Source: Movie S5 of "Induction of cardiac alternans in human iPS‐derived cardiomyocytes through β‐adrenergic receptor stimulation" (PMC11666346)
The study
The authors make cardiac cell sheet tissues from human iPS cell-derived cardiomyocytes (line 201B7) on a fibrin gel carried by a gel holder. They study cardiac alternans, in which strong and weak contractions alternate from beat to beat, testing culture conditions and drugs that act on calcium handling, contraction or beating rate.

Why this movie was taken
It belongs to the spontaneous-beating tests, without electrical pacing. The tissue, kept in Hanks' salt medium in ordinary air, was first given 1000 nM isoproterenol (a β-adrenergic agonist) to provoke alternans, then 300 nM ivabradine (an HCN channel inhibitor). In these tests ivabradine exposure lasted 30 min. This is an ordinary colour view of a holder with its tissue in a dish of red medium, with a metal tool touching the holder; no fluorescent marker is described. Single panel; no clock or scale bar is visible in the frames supplied, and the frame interval is not stated.

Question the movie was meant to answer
How does the tissue beat after ivabradine, in rate, regularity and size of successive contractions?

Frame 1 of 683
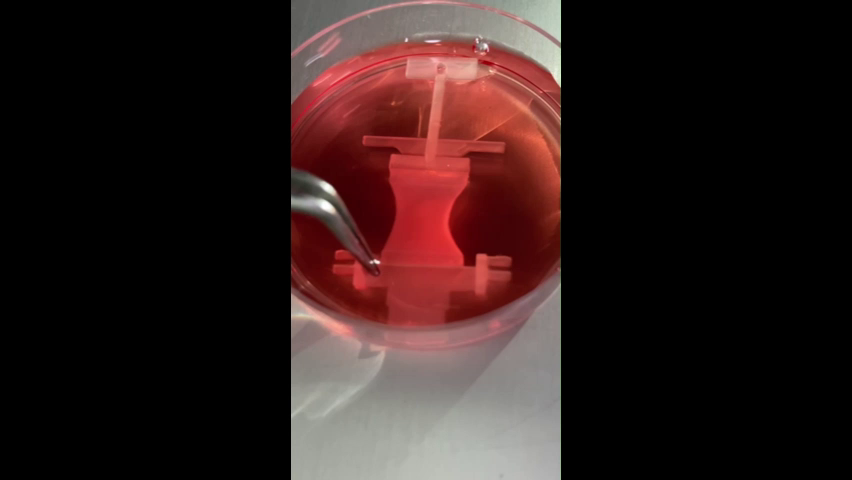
The tissue is a sheet of human iPS cell-derived cardiomyocytes on fibrin gel, strung between the two end bars of its holder and beating without pacing. In such sheets, spontaneously depolarising cells trigger action potentials that spread through gap junctions. Calcium entering through L-type channels releases more from the sarcoplasmic reticulum, myofilaments shorten, and SERCA and the Na/Ca exchanger then clear the calcium so the sheet relaxes.

Isoproterenol raises cAMP, which speeds pacemaking partly through HCN channels and increases calcium cycling. At short intervals, calcium release or reuptake may not recover fully before the next beat, so a strong contraction can be followed by a weak one. Ivabradine blocks the HCN current; the test is whether beating slows and, given longer to recover, successive contractions become equal. Isoproterenol's other effects on calcium handling and force should largely persist.

Here the sheet is intact and attached at both ends, with free edges curving inward to a narrow waist. That shape fits sustained inward tension from cells and compacted gel, not necessarily an ongoing beat. Forceps touch the near bar, probably steadying it so that shortening moves the far bar and its arm. One frame cannot show the contraction phase, rate or alternans.

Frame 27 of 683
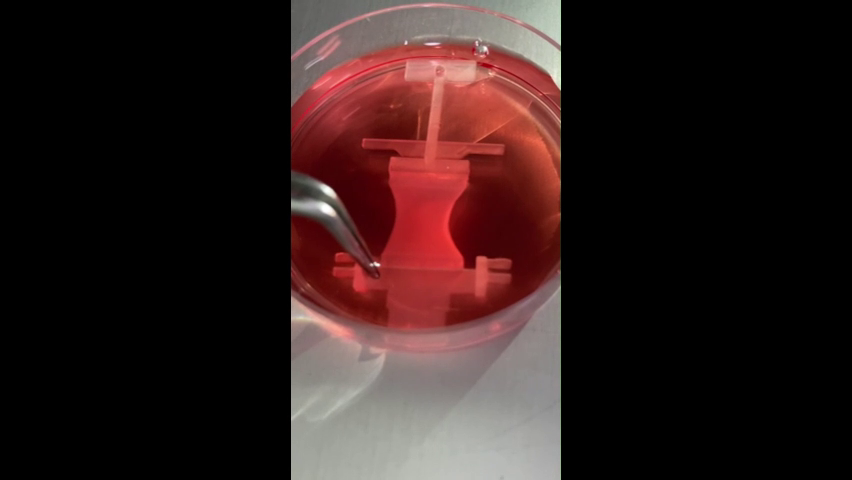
The sheet shows no resolvable beat over this stretch. The far bar keeps its distance from the forceps-held near bar to within about 1% of the sheet's length, and the waist stays equally narrow. The slight drift is shared by the dish, holder and forceps, so it is camera movement, not shortening.

The simplest reading is that the cardiomyocytes are in diastole, with cytosolic calcium low and few cross-bridges cycling. The narrow waist persists without a visible twitch, which supports resting tension from cells and compacted gel. A long pause would fit ivabradine slowing diastolic depolarisation, but this is only a guess: the frame interval is unknown, and a twitch too weak to bend the holder would be missed. Neither slowing nor arrest can be claimed, and alternans needs several successive beats.

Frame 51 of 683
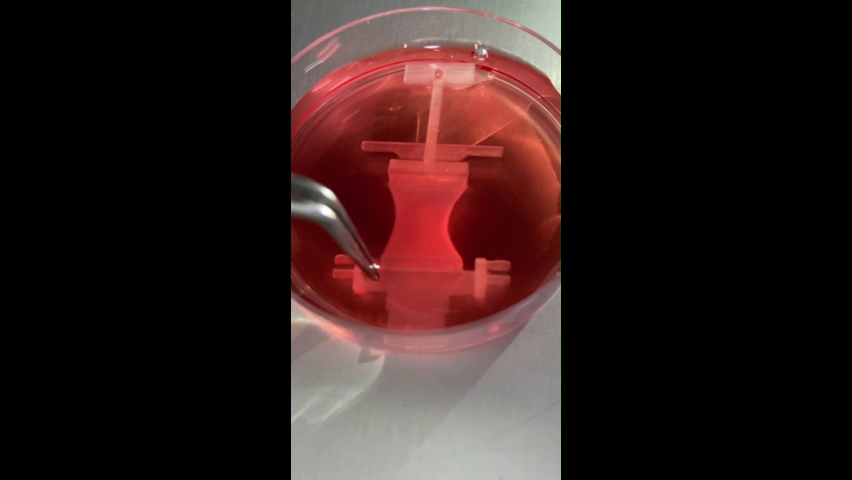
The sheet again shows no resolvable contraction. Its far bar stays the same distance from the forceps-held near bar, and the waist does not narrow and recover. The small shift is shared by the dish, holder and forceps, so it is again camera movement.

The quiet stretch seen so far is therefore longer, which fits cardiomyocytes resting in diastole between beats, with calcium held in the sarcoplasmic reticulum and only resting tension drawing in the free edges. If this is one long diastole, pacemaker cells are probably depolarising slowly toward threshold, as expected with HCN current blocked. The rest is continuous, with no brief twitch interrupting it, but it cannot be told apart from beats too small to move the bar or from a tissue that has stopped beating. With no beat yet to measure, rate, regularity and alternans remain open.

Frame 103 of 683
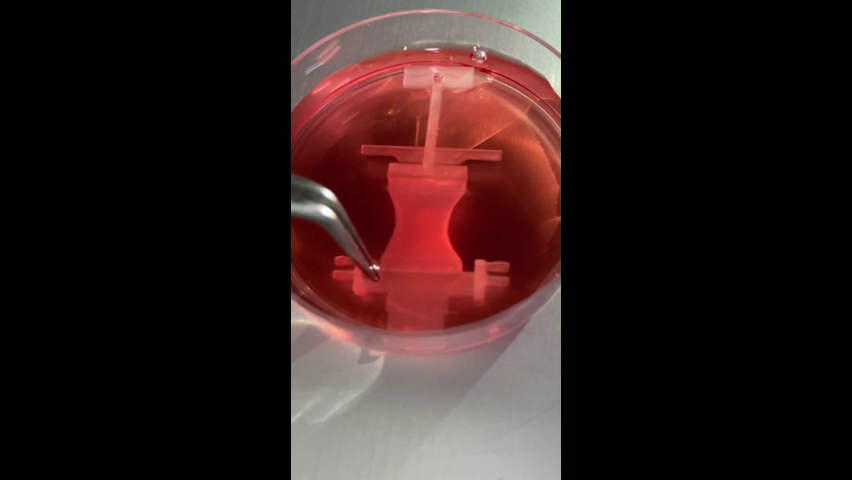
The sheet rests for most of this stretch and then starts its first visible contraction. From about frame 100 the cardiomyocytes draw the far bar toward the forceps-held bar, and by 103 the sheet is about 2% shorter and still shortening. The crosspiece and the base of the arm are pulled along with the bar, while the near bar, forceps and far dish rim stay put, so this is active shortening and not a change in viewing angle.

A pacemaker site has probably reached threshold, and excitation has spread through gap junctions so that calcium release engages cross-bridges across the sheet. At least 100 frames of rest came before it. That fits slow diastolic depolarisation with HCN current blocked, though other currents and calcium release driving inward Na/Ca exchange could also bring the cells to threshold. The tissue has therefore not been silenced. The peak is not yet reached, so the strength of this beat, the rate, the regularity and any alternans are still unknown.

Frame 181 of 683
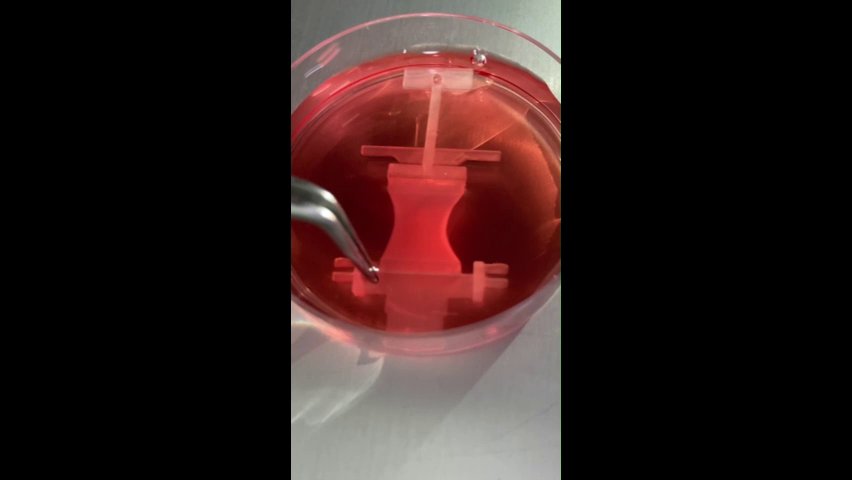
The sheet completes its first beat and returns to rest. The cardiomyocytes shorten it to a peak of about 5% near frame 111, drawing the far bar, crosspiece and arm base toward the forceps-held bar while the dish stays still. They then let go slowly: half the shortening is left at about 133, and the bar is nearly back by 145. A long diastole follows through 181, with the waist as narrow as before and no second twitch.

Contraction takes about 11 frames but relaxation about three times as long. Calcium was presumably released quickly and then cleared gradually by SERCA and Na/Ca exchange, or calcium entry was prolonged, so that cross-bridges kept cycling for some time. Isoproterenol would be expected to speed clearance through phospholamban phosphorylation, so the slow decline is noteworthy, although the frame interval is unknown and bar movement reports force, not calcium. One beat has no neighbour to be compared with, so its 5% cannot yet be called strong or weak, and rate and alternans are still open.

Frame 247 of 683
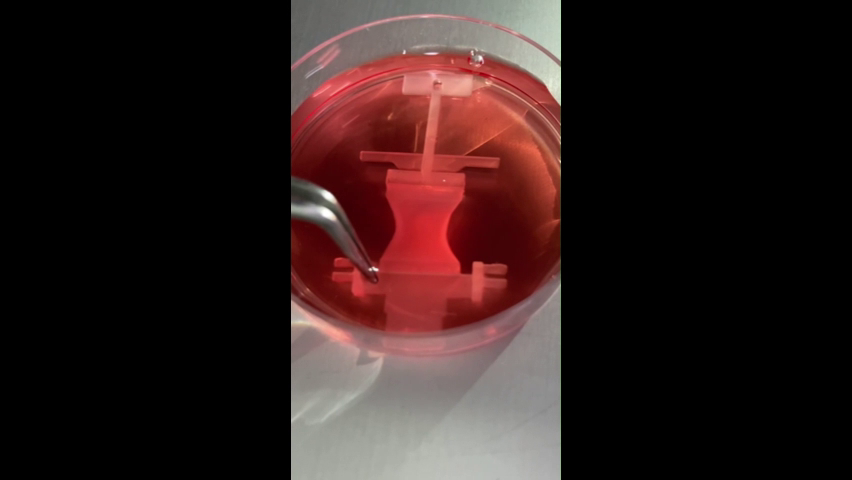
The sheet begins a second and faster contraction. After resting until about frame 241, the cardiomyocytes pull the far bar clearly toward the forceps-held bar, and by 247 the sheet is already about 6% shorter and still shortening. The crosspiece, arm and arm base travel with the bar, while the near bar and forceps stay put and the far dish rim hardly moves relative to them, so this is contraction and not viewing angle.

A pacemaker site has probably reached threshold again, about 141 frames after the previous onset at 100. This beat has already passed the 5% peak of the first one, and the sheet shortens at about 1% per frame instead of 0.6%. More calcium was probably released, or more of the sheet was recruited, so that more cross-bridges pull at once. The long rest fits ivabradine slowing diastolic depolarisation, without proving it. A weak beat followed by a strong one is the pattern expected of alternans, but two beats cannot show that it repeats.

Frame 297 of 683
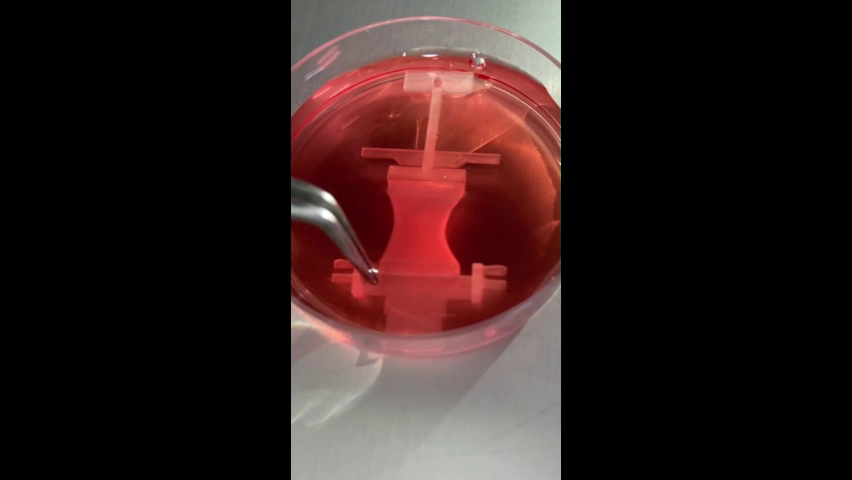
The sheet completes its second beat, which is clearly stronger than the first. The cardiomyocytes shorten it to about 8% by frame 255, against about 5% in the first beat. They then relax quickly, with half the shortening lost by about 265 and about a tenth left at 273, and the sheet rests through 297 with no sign of a second twitch.

The stronger beat is also the shorter one: it stays above half its peak for about 21 frames, where the weaker one did so for about 30. A large release followed by fast clearance by SERCA and Na/Ca exchange would end the pull early, whereas in the weaker beat calcium probably stayed moderately raised for longer. This is a guess, since the bar reports force only. Isoproterenol would favour both a large release and quick clearance, through phospholamban phosphorylation. Weak-and-long followed by strong-and-brief suggests that calcium cycling differs from beat to beat. The next beat will show whether the sheet alternates or is simply growing stronger.

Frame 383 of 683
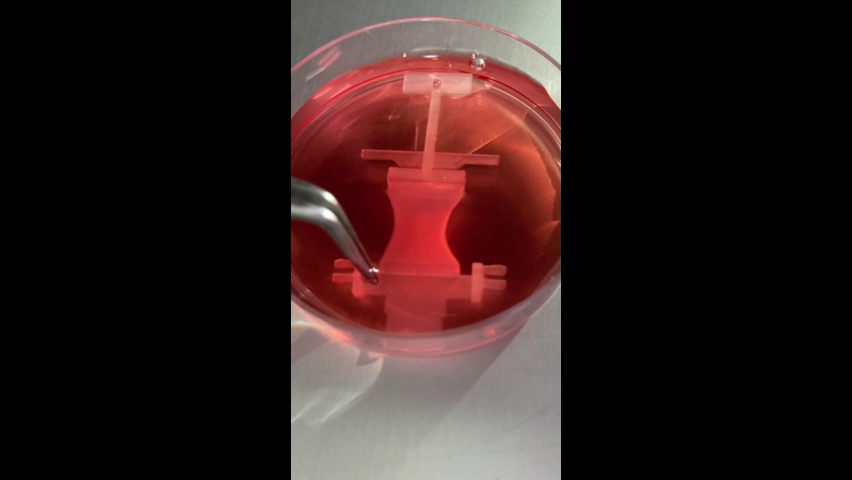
The sheet stays in diastole for nearly all of this stretch and begins its third contraction at the end. Nothing interrupts the rest through about frame 380, and the waist and the gap between the bars hold steady. From about 381 the far bar, crosspiece and arm base start toward the forceps-held bar while the dish rim stays still, so the sheet is about 1% shorter by 383 and still shortening.

The onset comes about 140 frames after the second, which itself came 141 frames after the first. Such even timing suggests one dominant pacemaker firing slowly, with diastolic depolarisation probably slowed by HCN block. The rest that has just ended lasted about 100 frames after relaxation, several times longer than the contraction. If recovery of release channels or refilling of the sarcoplasmic reticulum depended only on rest, this beat should be about as strong as the last. If calcium cycling is alternating, it should be weak again.

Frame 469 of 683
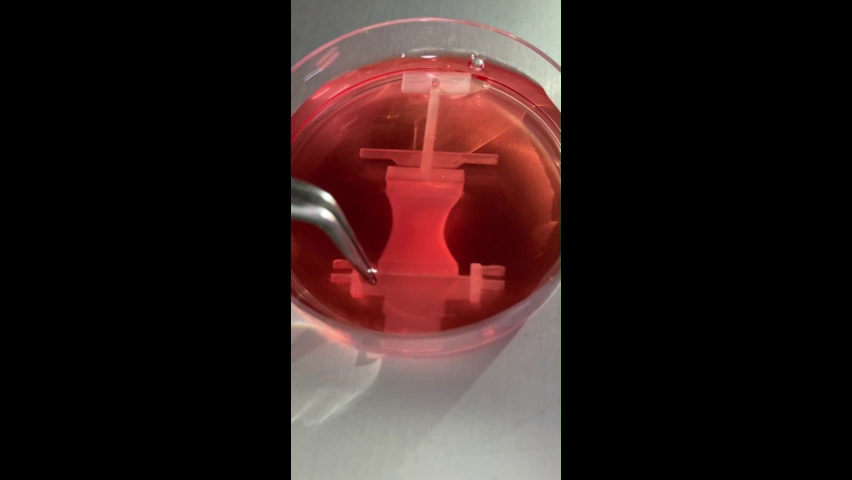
The sheet's third beat is weak again. The cardiomyocytes shorten it to a peak of about 5% near frame 392, against about 8% in the second beat, and pull the far bar, crosspiece and arm base while the dish stays put. They relax slowly, with half the shortening still present at about 413, and reach rest by about 427, where the sheet stays through 469.

Strength has now gone weak, strong, weak at nearly equal intervals of about 141 and 140 frames. This beat also repeats the first one's slower rise and long, drawn-out relaxation. That is the pattern of mechanical alternans. Premature firing does not explain the weakness, because this beat came on time and after a slightly longer rest than the strong one did. The alternation therefore probably lies in calcium handling: a large release may leave the next one smaller, through store content or slow recovery of release channels, and a small release lets the following one be large. Excitation failing in part of the sheet on every other beat could look similar.

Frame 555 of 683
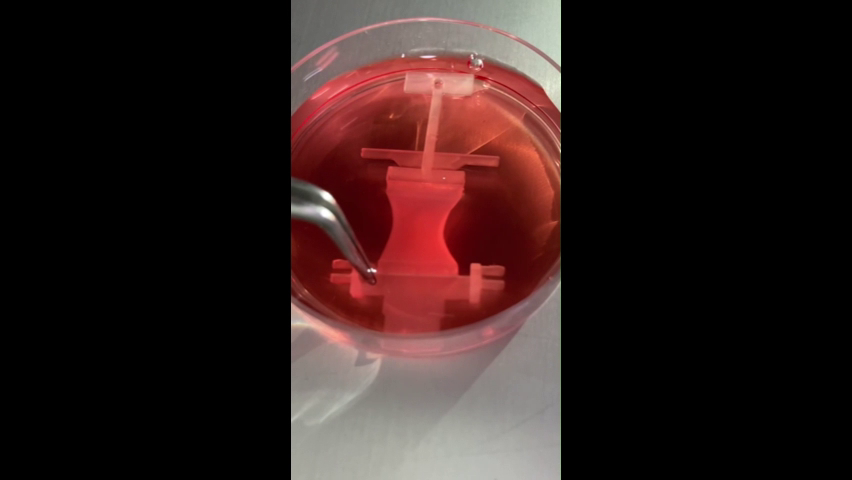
The sheet's fourth beat is strong, so the alternation continues. From about frame 522 the cardiomyocytes shorten it to a peak of nearly 8% at about 536, while the dish stays put. Half the shortening is gone by about 547 and a tenth is left at 555, when the arm is still displaced slightly sideways.

The four peaks have been about 5, 8, 5 and 8% of the sheet's length, with onsets 141, 140 and 141 frames apart. Rhythm is steady while force alternates, and the strong beats are the quicker ones both to shorten and to relax. One dominant pacemaker probably drives every beat, and the difference arises after excitation, most simply in how much calcium each beat releases. In rabbit heart, release alternates before the diastolic store content does, which points to refractory release channels [PMC8144333]; whether that holds here is unknown. In any case, the slow firing expected under HCN block has not made successive contractions equal, so this rest is not long enough to abolish alternans in this tissue.

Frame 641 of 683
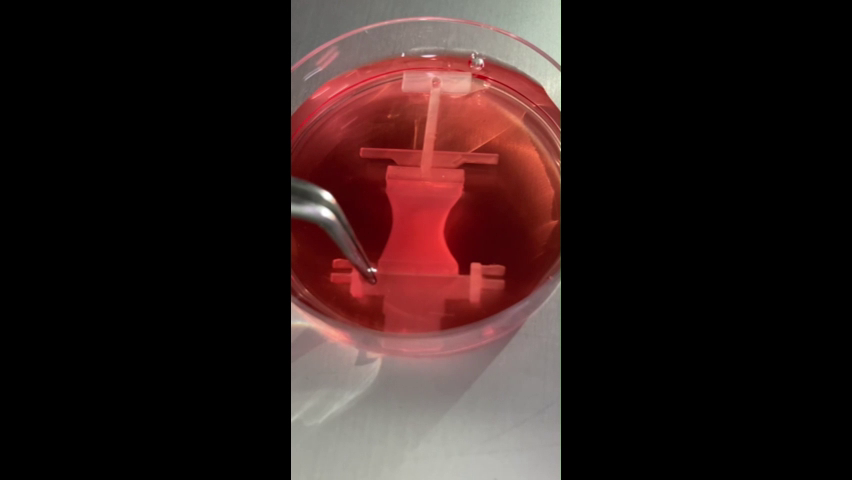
The sheet finishes relaxing from its fourth beat and then stays in diastole. By frame 569 the far bar has returned the last small distance, and most of the sideways displacement of the arm has gone. Through 641 the gap between the bars and the waist then hold steady, with no second twitch and no weak beat large enough to see.

Every beat so far, weak or strong, has been followed by a quiet rest of about 95–105 frames. The weak contractions are therefore beats in their own right, occurring on schedule, and not early extra beats coupled to the strong ones. The cardiomyocytes have presumably cleared calcium from the cytosol. With HCN current blocked, pacemaker cells are probably drifting slowly toward threshold while the sarcoplasmic reticulum refills.

If the interval of about 141 frames holds, the next beat is due at about 663, and if the alternation holds it should be weak, with a peak of about 5%. Slowing by ivabradine cannot be shown without the pre-drug rate.

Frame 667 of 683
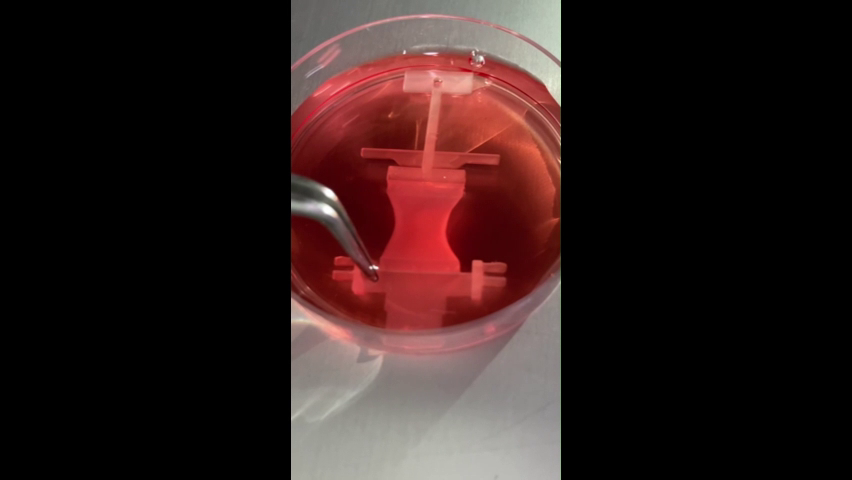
The sheet rests until about frame 662 and then starts its fifth contraction. By 667 it has shortened by about 3%. The near bar, forceps and dish rim drift together with the camera, but the far bar, crosspiece and arm base do not follow them, because the sheet is pulling that end of the holder in.

The onset falls about 140 frames after the fourth, as the steady rhythm predicted. One dominant pacemaker has probably crossed threshold again after slow depolarisation under HCN block, and calcium release is engaging cross-bridges. The shortening speed, about 0.6% per frame, already matches the two weak beats and not the two strong ones, which shortened at about 1% per frame. That suggests a smaller calcium release from the very start of the beat, as alternans would give. The peak must be seen to confirm it.

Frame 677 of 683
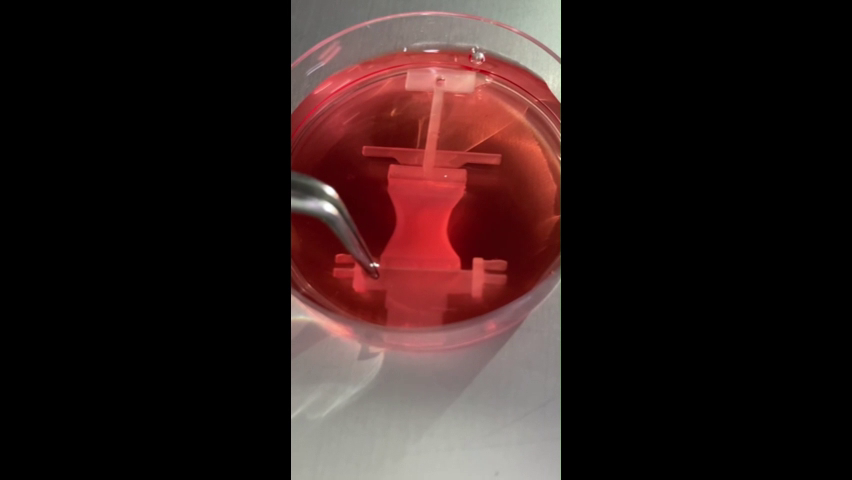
The sheet reaches the peak of its fifth contraction, and it is weak, as the alternation predicted. The cardiomyocytes shorten it to about 5% at frame 673, well short of the fourth beat's 8%, and by 677 it has barely begun to relax. The dish, near bar and forceps drift together with the camera, but the gap between the bars narrows and stays narrow, so the shortening is real.

The five peaks now run about 5, 8, 5, 8 and 5%, at onsets 140–141 frames apart. Each strong beat has been followed by a weak one and each weak beat by a strong one. Calcium release probably alternates under a steady pacemaker: a large release leaves the next one reduced, by lower store content or incomplete recovery of the release channels. The long rests, probably lengthened by HCN block, have not broken this cycle. Isoproterenol's effects on calcium entry, uptake and release should persist in ivabradine, and could sustain it.

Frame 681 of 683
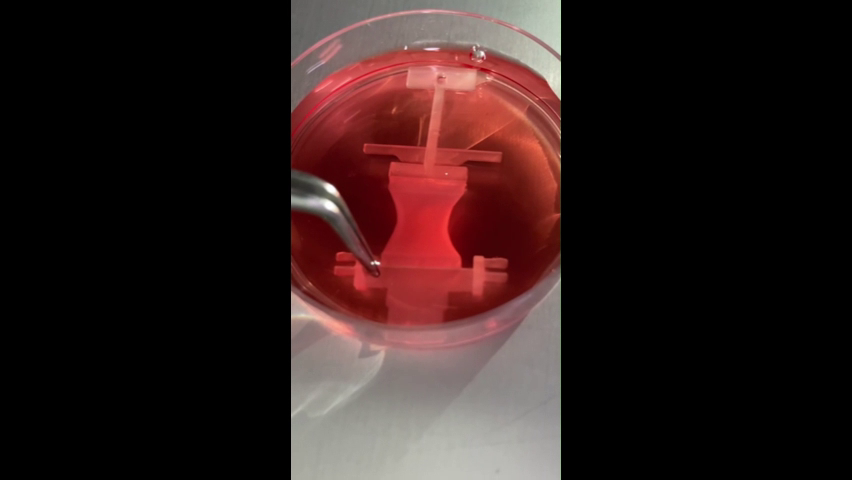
The sheet is just past the peak of its fifth beat and is beginning to relax. It is still about 4.3% shorter than at rest, down from about 5% at the peak. The dish, holder and forceps move together here because the camera moves, but the gap between the bars remains clearly narrower than it was before the contraction.

The cardiomyocytes are letting go slowly. A strong beat had lost about half its shortening 10 frames after the peak, whereas this one has lost only about a fifth after 8. That is how the earlier weak beats relaxed, so strength, speed of shortening and speed of relaxation all alternate together. Cross-bridges are probably held on by a calcium signal that is smaller but lasts longer, though force alone cannot show this.

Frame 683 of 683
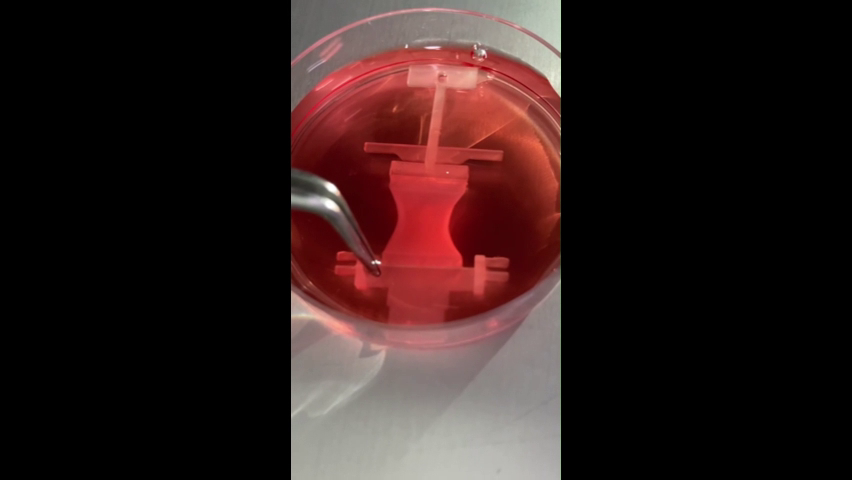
The sheet ends the recording part-way through relaxing from its fifth beat, still about 4% shorter than at rest. The small movement of the far bar away from the forceps-held bar continues that slow relaxation, with some camera movement added. Its end is not recorded.

Across the movie the sheet gave five beats with onsets at about 100, 241, 381, 522 and 662, an almost constant interval of 140–141 frames. Their peaks alternated: about 5, 8, 5, 8 and 5% of the sheet's length. The weak beats reached only about 60–65% of the strong ones and lasted longer. The pacemaker is therefore slow and regular in frames, while contraction strength keeps alternating after ivabradine. This fits alternating calcium release at a fixed rate, though calcium and voltage are not reported here. Whether ivabradine slowed the beating, or changed the depth of alternans, needs the same tissue recorded before the drug.

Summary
Cardiomyocytes derived from human iPS cells form an electrically coupled sheet. Spontaneous depolarisation triggers calcium release, the myofilaments shorten, and the sheet bends its holder; calcium clearance then lets it lengthen. Electrical and calcium steps are known from other work; this movie shows only mechanics.

The sheet beats five times, with a narrow waist and long rests between beats. Contractions begin at about frames 100, 241, 381, 522 and 662 and peak at about 111, 255, 392, 536 and 673. Peak shortening alternates: about 5, 8, 5, 8 and 5% of the sheet's length. Strong beats rise at about 1% per frame and stay above half their peak for about 21 frames; weak beats rise at about 0.6% per frame and stay there for 28–30. The fifth beat is still relaxing when the recording ends. No extra beats occur in the rests, and resting length shows no sustained contracture.

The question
After ivabradine the sheet beats slowly and regularly but unequally. The four intervals are 140–141 frames, so rhythm is steady. Contractions alternate weak and strong throughout, with weak ones about 60–65% of strong ones: mechanical alternans persists in this recording. Beats per minute cannot be given without the frame interval; only if the file runs at a common 30 frames per second would the interval be about 4.7 s, or 13 per minute. Without the isoproterenol-only recording of this tissue, the movie does not show how far ivabradine slowed it or whether it changed the depth of alternans. It does show that the rests present here were not enough to abolish it.

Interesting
1. Alternans persists although each beat follows a mechanical rest of about 95–105 frames, and the weak beats follow the slightly longer rests. Simple dependence on rest would predict the opposite. Calcium cycling that alternates by itself is a better guess: release can alternate before store content does in rabbit heart [PMC8144333], and a model of human atrial tissue gives calcium-driven alternans at slower rates when release-channel inactivation is altered [PMC4263367]. Testing it needs store calcium and voltage recorded in ivabradine, and one deliberately delayed beat to see whether it resets the sequence.

2. Weak beats last longer than strong ones. In the study's calcium movie of isoproterenol-treated sheet tissue (Movie S4), small transients are likewise broader and about two-thirds the height of the large ones, at about 0.95 s intervals. Almost the whole imaged field alternates in the same phase. The untreated sheet (Movie S3) beats every 2 s or so without alternation. The shared shape suggests the same process here, perhaps a small release leaving L-type channels less inactivated and calcium entry longer. That link is a guess; part of the sheet failing on alternate beats is the rival, and calcium mapping of the whole sheet in ivabradine would decide.

3. The sheet keeps firing in ivabradine. The reported half-blocking concentration for HCN channels is about 2 µM [PMC9108390], so 300 nM probably blocks only part of the current; calcium release driving Na/Ca exchange could also help. Persistence is certain, mechanism is not. Test higher doses, then ryanodine or exchange inhibition, while recording voltage and calcium.

4. The arm swings sideways late in every fully recorded beat, further in strong beats, and one side of the far end is pulled further than the other. Uneven force or later relaxation on one side could do this, but so could holder geometry. Regional strain tracking on a rigid mount would separate them.

